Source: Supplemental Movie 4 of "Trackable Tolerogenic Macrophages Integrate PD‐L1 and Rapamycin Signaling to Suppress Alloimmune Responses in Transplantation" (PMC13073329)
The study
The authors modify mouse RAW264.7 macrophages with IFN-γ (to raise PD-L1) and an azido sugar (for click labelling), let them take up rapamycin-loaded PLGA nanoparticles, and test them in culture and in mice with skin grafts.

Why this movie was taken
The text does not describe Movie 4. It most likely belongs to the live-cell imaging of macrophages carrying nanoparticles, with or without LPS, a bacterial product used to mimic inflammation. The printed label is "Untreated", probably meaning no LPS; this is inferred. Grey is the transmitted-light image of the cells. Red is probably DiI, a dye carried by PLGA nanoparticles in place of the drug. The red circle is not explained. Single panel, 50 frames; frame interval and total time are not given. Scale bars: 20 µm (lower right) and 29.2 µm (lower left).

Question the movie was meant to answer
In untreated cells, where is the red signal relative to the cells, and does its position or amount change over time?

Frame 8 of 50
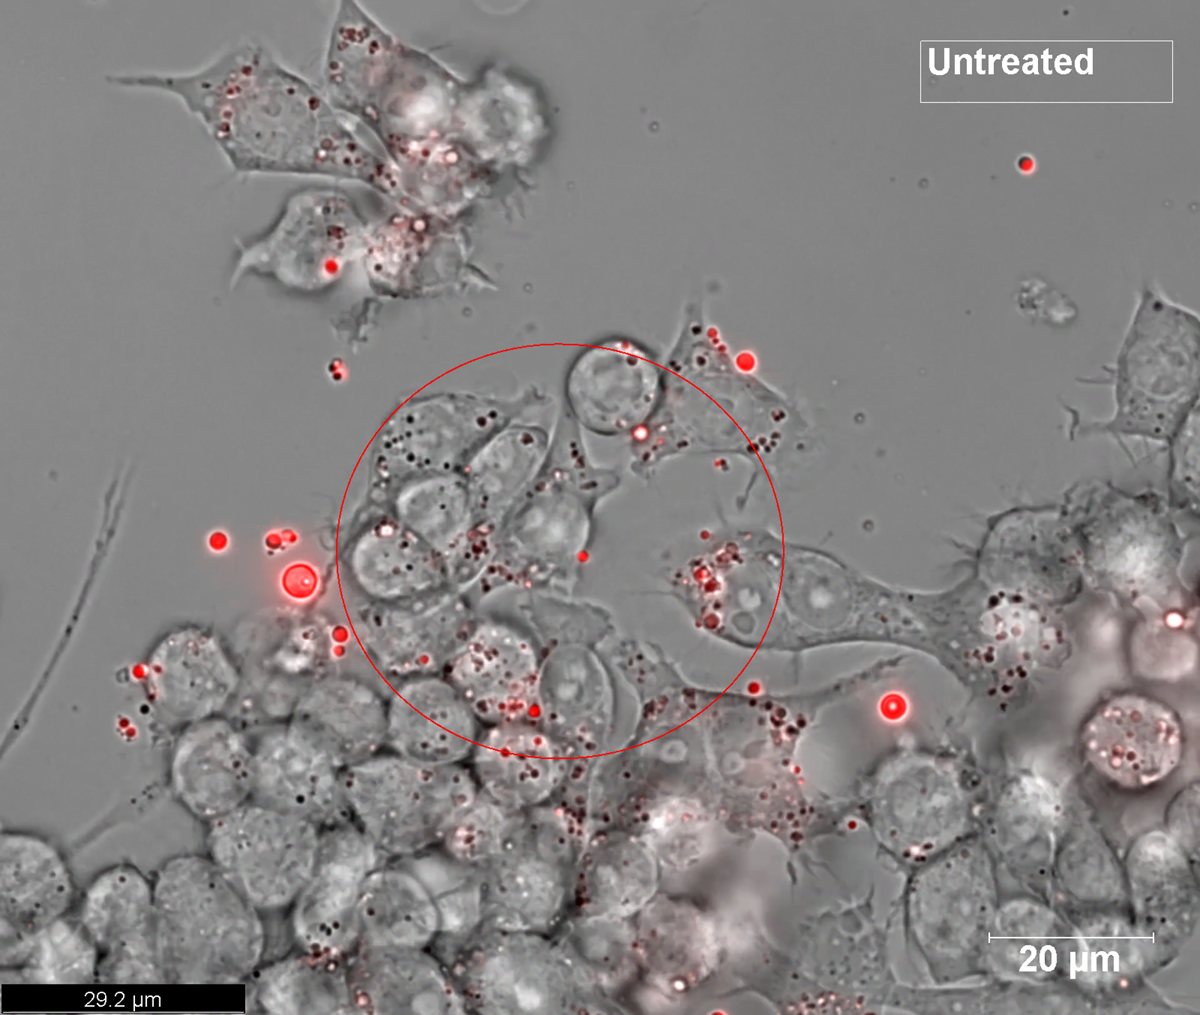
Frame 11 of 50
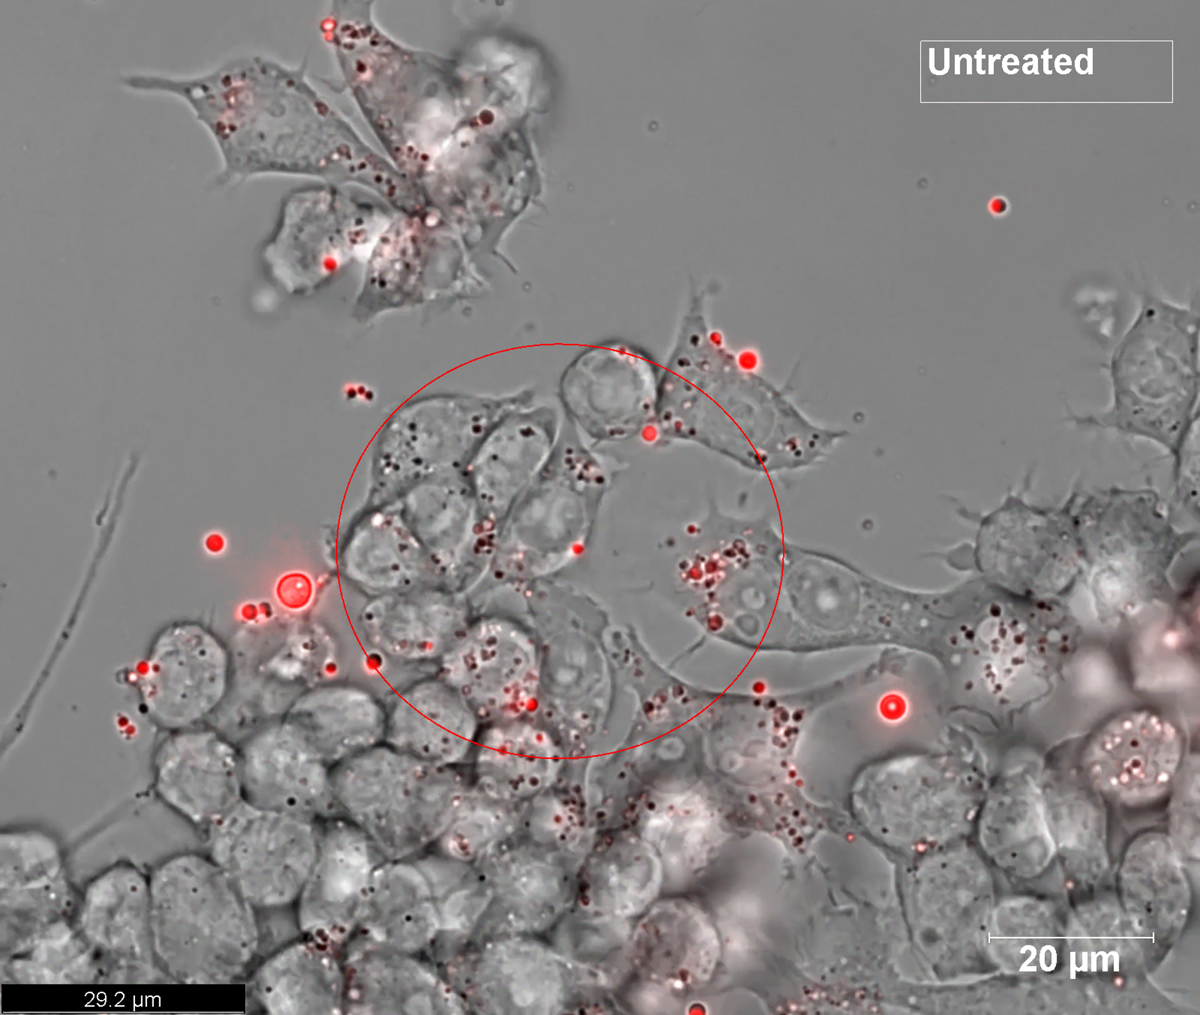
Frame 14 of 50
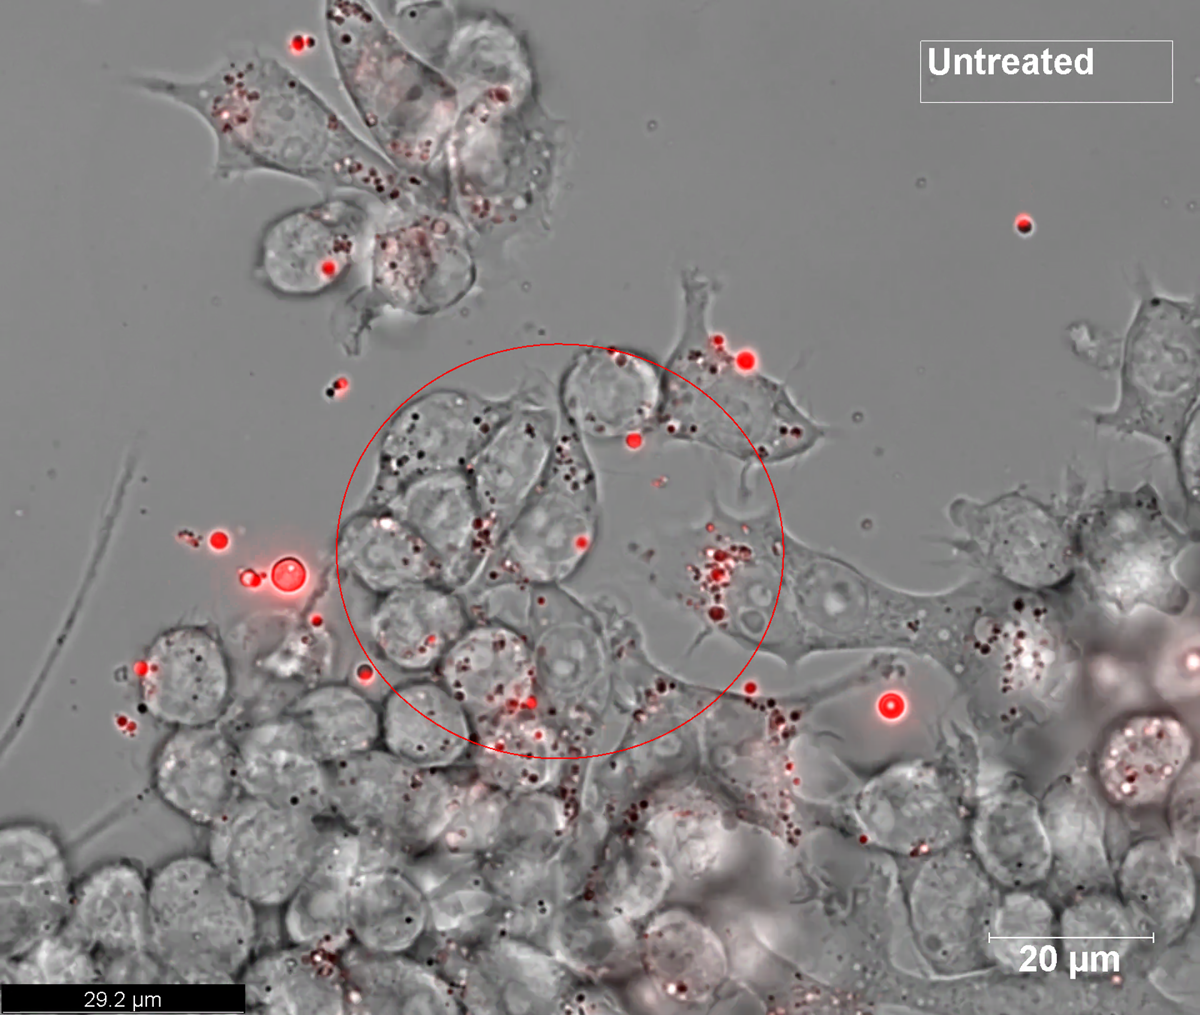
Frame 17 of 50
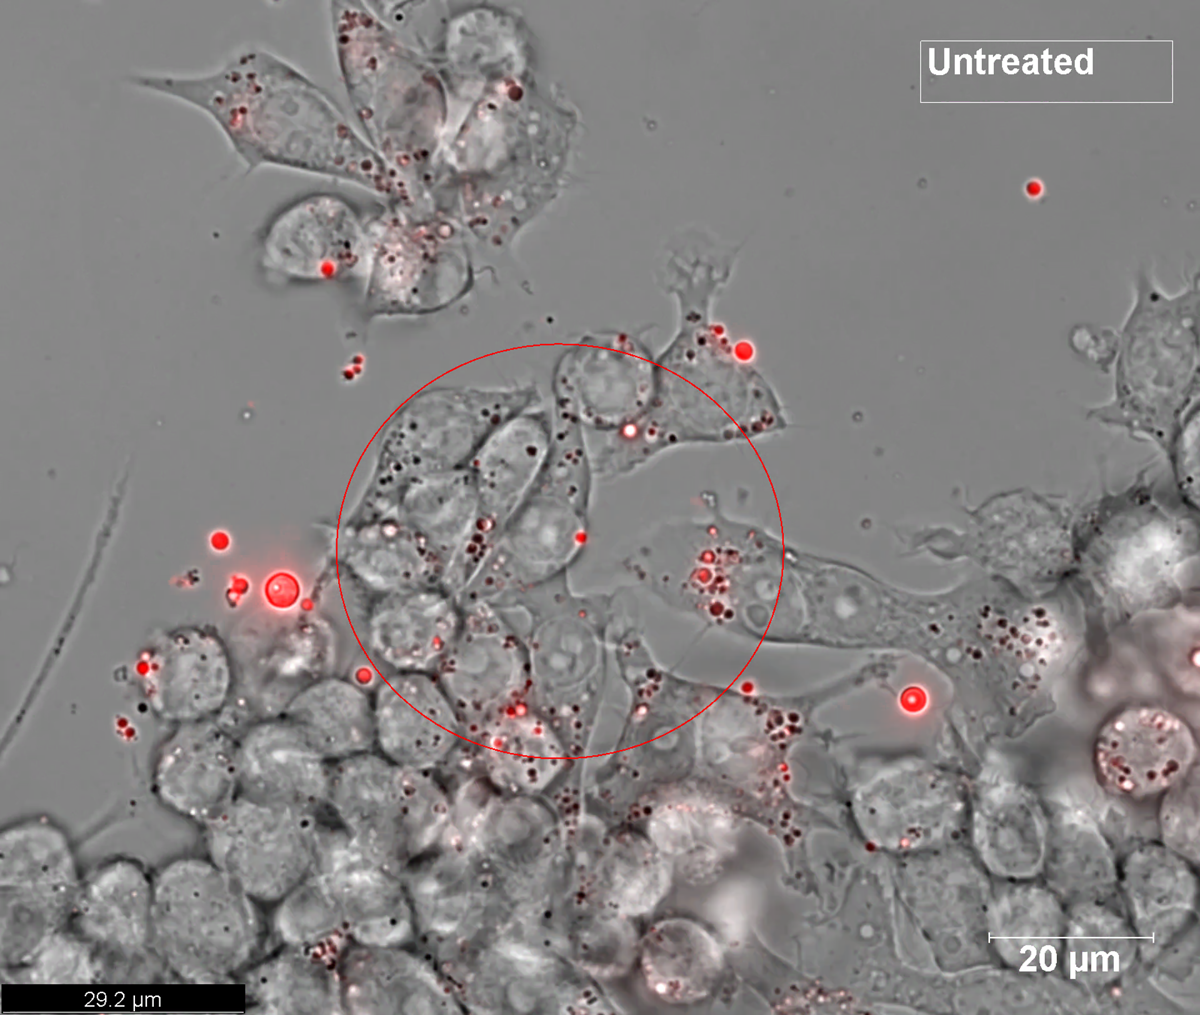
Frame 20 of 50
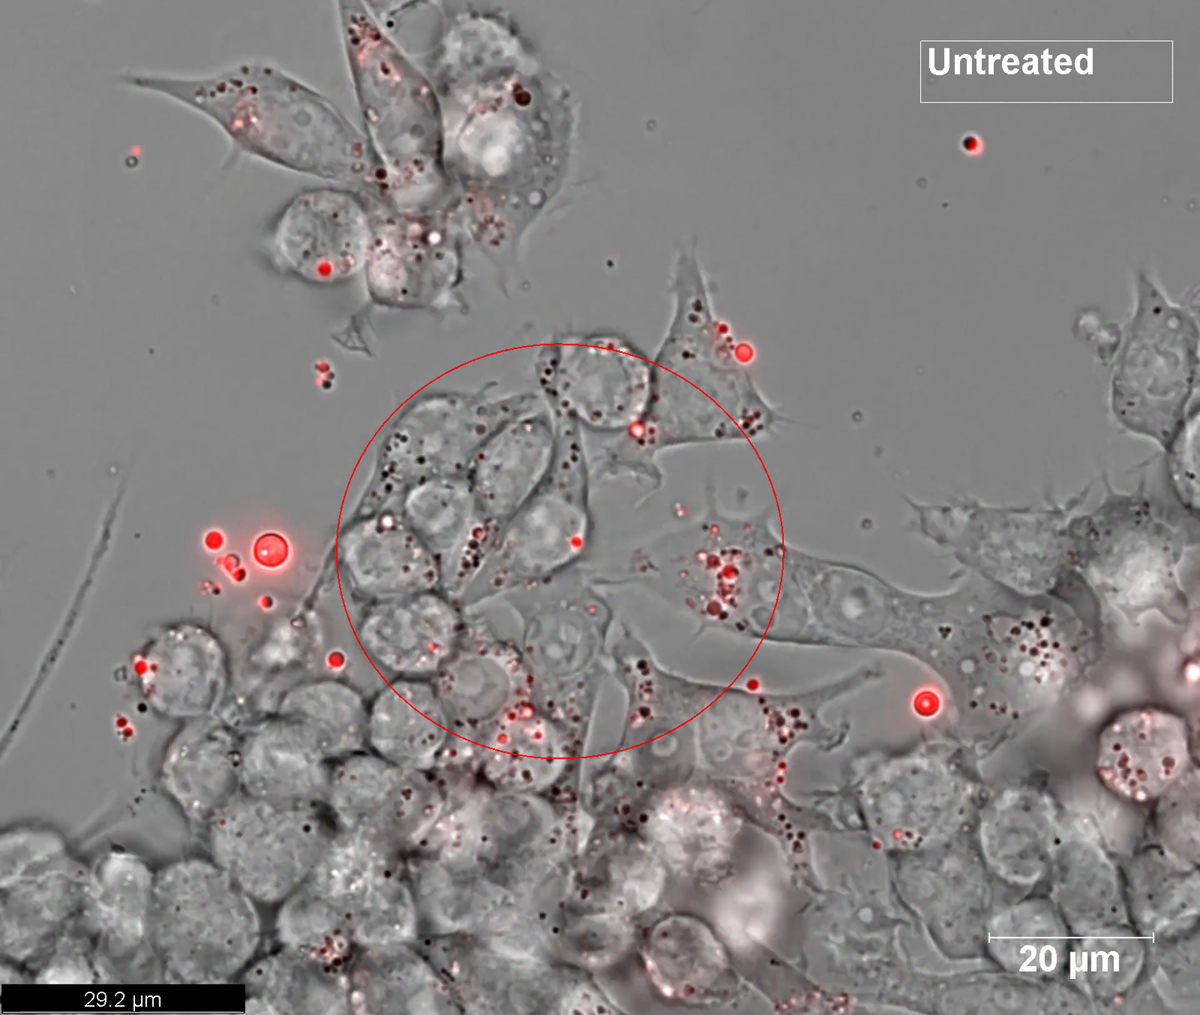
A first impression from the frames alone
The sphere leaves its resting site, travels with the cell edge, then returns to almost the same spot and stays. The sphere sits still in frames 8–16. It shifts several µm toward and along the elongated cell's edge in frames 17–27, then is back by frame 29 at a position I cannot distinguish from the first by eye (well under 1 µm). It stays there to frame 50. A small stationary speck in the medium keeps the same offset from both resting positions, so stage drift does not explain the match. Free drift should not restore one location and then hold it. Inference: the sphere may be on an elastic tether (a retraction fibre or membrane strand), a sticky footprint or substrate pit may recapture it, or the cell edge may pick it up and put it back. Earlier notes described contact and release but missed the exact return.

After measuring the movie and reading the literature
Drifting dye-loaded sphere sticks twice at one spot
One 3-micrometre dye-loaded sphere lying between macrophages stops dead, leaves as a cell thread touches it, wanders up to about 6.6 micrometres away, then stops again within about 0.1 micrometre of the same place, apparently turned to a different angle, which fits a sticky spot on the dish better than a leash.

This is one sphere and one return, in one of two independent fields, and the cause cannot be tested with the movies available: there is no cell-free control, stain, height signal or faster imaging.

The bay between the long cell and the round cell below holds one bright DiI sphere about 3 µm across. It wanders in frames 1-7, stops in 8-16, wanders in 17-27, and stops from 28 to the end. After removing drift measured on background features, the two stopping places differ by 0.34 and 0.71 px, about 0.10 µm, though the sphere went up to 6.6 µm away in between. The red-only and transmitted-only exports of the same field give 0.06 and 0.15 µm. The central observation is confirmed. One part needs correcting: the sphere moves along the cell edge rather than with it.

What brings it back? A bright spot inside the sphere acts as an orientation mark. It shifts from frame to frame while the sphere wanders and is frozen during both stops, but at different offsets. If the spot is a fixed feature of the sphere, which I infer, the sphere is gripped each time by a different part of its surface. The place then holds the memory. That favours a small sticky spot or adhesive dent on the dish, and counts against a leash or a smooth pit. The mobile steps overlap those of loose spheres nearby, and cells wall the pocket, so coming back past one spot is expected.

In frame 17 a thin thread joins a cell protrusion to the sphere as it leaves. The contact is seen; that it caused the release is not. In a published study of macrophages and stuck bacteria, filopodium contact alone was not enough.

The empty site shows no mark, and no red residue when the sphere is farthest. Macrophages can leave membrane fragments on their substrate, but serum protein or a scratch would serve equally.

Against a general effect: 14 of 15 sphere tracks in this field, and all tracks in the LPS field, lack a locked rest followed by return. A few spheres do pass back through earlier positions without stopping. A post hoc uniform model puts a chance match at about 0.4%.

The passages found in the paper do not mention this; Figures 2 and 3 do not show it; Figure S12 was unavailable. Pinning of microspheres on surface features is known. I judge this a well-measured, probably ordinary case of reversible sticking.

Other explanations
1. Elastic tether (retraction fibre or membrane strand), about 13%. For: a thread touches the sphere at frame 17; excursions stay under 7 µm. Against: that thread leads to a protrusion, not to the resting site; no strand is seen over the empty site in frames 18-27; the sphere lingers near the cell edge; both rests are rigid and differ in the bright-spot offset. A strand below transmitted-light resolution is not excluded.
2. Cell edge picks it up and puts it back, about 9%. For: it is close to the edge in most of frames 18-26. Against: it slides along an edge that moves little, and no protrusion is seen placing it at frame 28.
3. Pit or scratch without adhesion, about 7%. For: needs no chemistry. Against: a smooth pit should leave rotation free, yet the bright spot is frozen; no pit is visible.
4. Chance halt at the same place, about 4%. The 0.4% figure is post hoc, one event picked from many.
5. Artefact (drift, repeated frames, tracking swap), about 2%. Against: drift measured and removed; successive frames all differ (mean difference 9.6-11); diameter constant; three exports agree.

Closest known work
Nearest opened: PMC5691049 (passages): 5-10 µm polystyrene spheres pin on small glass features by contact adhesion and flow. Same: micrometre sphere held at a definite place on a surface. Differs: engineered crests, driven flow, no cells, and no release and return in the passages read.
PMC3791455 (passages): macrophage filopodia hold surface-bound E. coli; filopodium contact alone did not displace them and a lamellipodium was needed. Same: macrophage protrusion on a surface-stuck particle. Differs: fimbrial bonds, no return. It speaks against crediting the thread alone with release.
PMC6750930 (passages): macrophage filopodia and lamellipodia leave about 30 nm membrane particles stuck to the substrate. Same: a possible invisible source of sticky spots. Differs: no capture of spheres.
PMC4718715 (abstract opening only): colloids can detach from shallow energy wells set by surface heterogeneity. Same: reversible sticking. Differs: no cells.
What is left as new: only the single case of release and return to one spot beside macrophages. Searches in checks gave no such report in titles and abstract openings.

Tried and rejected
Stage drift as the cause of the match: rejected. The first drift run was clipped by a small search window and repeated with a wider one. The long fibre and one speck (sp3) gave poor fits and were dropped. Specks sp1 and sp2 moved less than the others and were not used; they may be dirt on the optics. If they were the true reference the mismatch would be about 2-3 px (0.3 µm) instead of 0.10 µm; the debris and other specks argue against this.
OTHER SPHERES COMING BACK: this did happen loosely. With a 2 px limit, three other main-field tracks had revisits: 6 of 840 pairs for the sphere at (742, 360), 2 of 761 and 1 of 53; the subject had 173 of 915. With 4 px, (742, 360) had 18. None of these had a long still run (1-2 steps under 2 px, versus 22 for the subject), so they are passes, not locked rests. The LPS body at (1069, 665) had 38-42 revisits at 4 px but no still run.
Apparent excess red at the empty site in frames 20 and 23-27 (up to 24 versus about 6 nearby) rises as the sphere nears, so I read it as halo; a faint residue there is not strictly excluded, but frames 18-19 show none.
The edge-finder failed on some rays (e.g. frames 18-19, 24-28); only consistent rays were used. The bright-spot search window limits its measured offset, so no exact rotation angle is claimed.

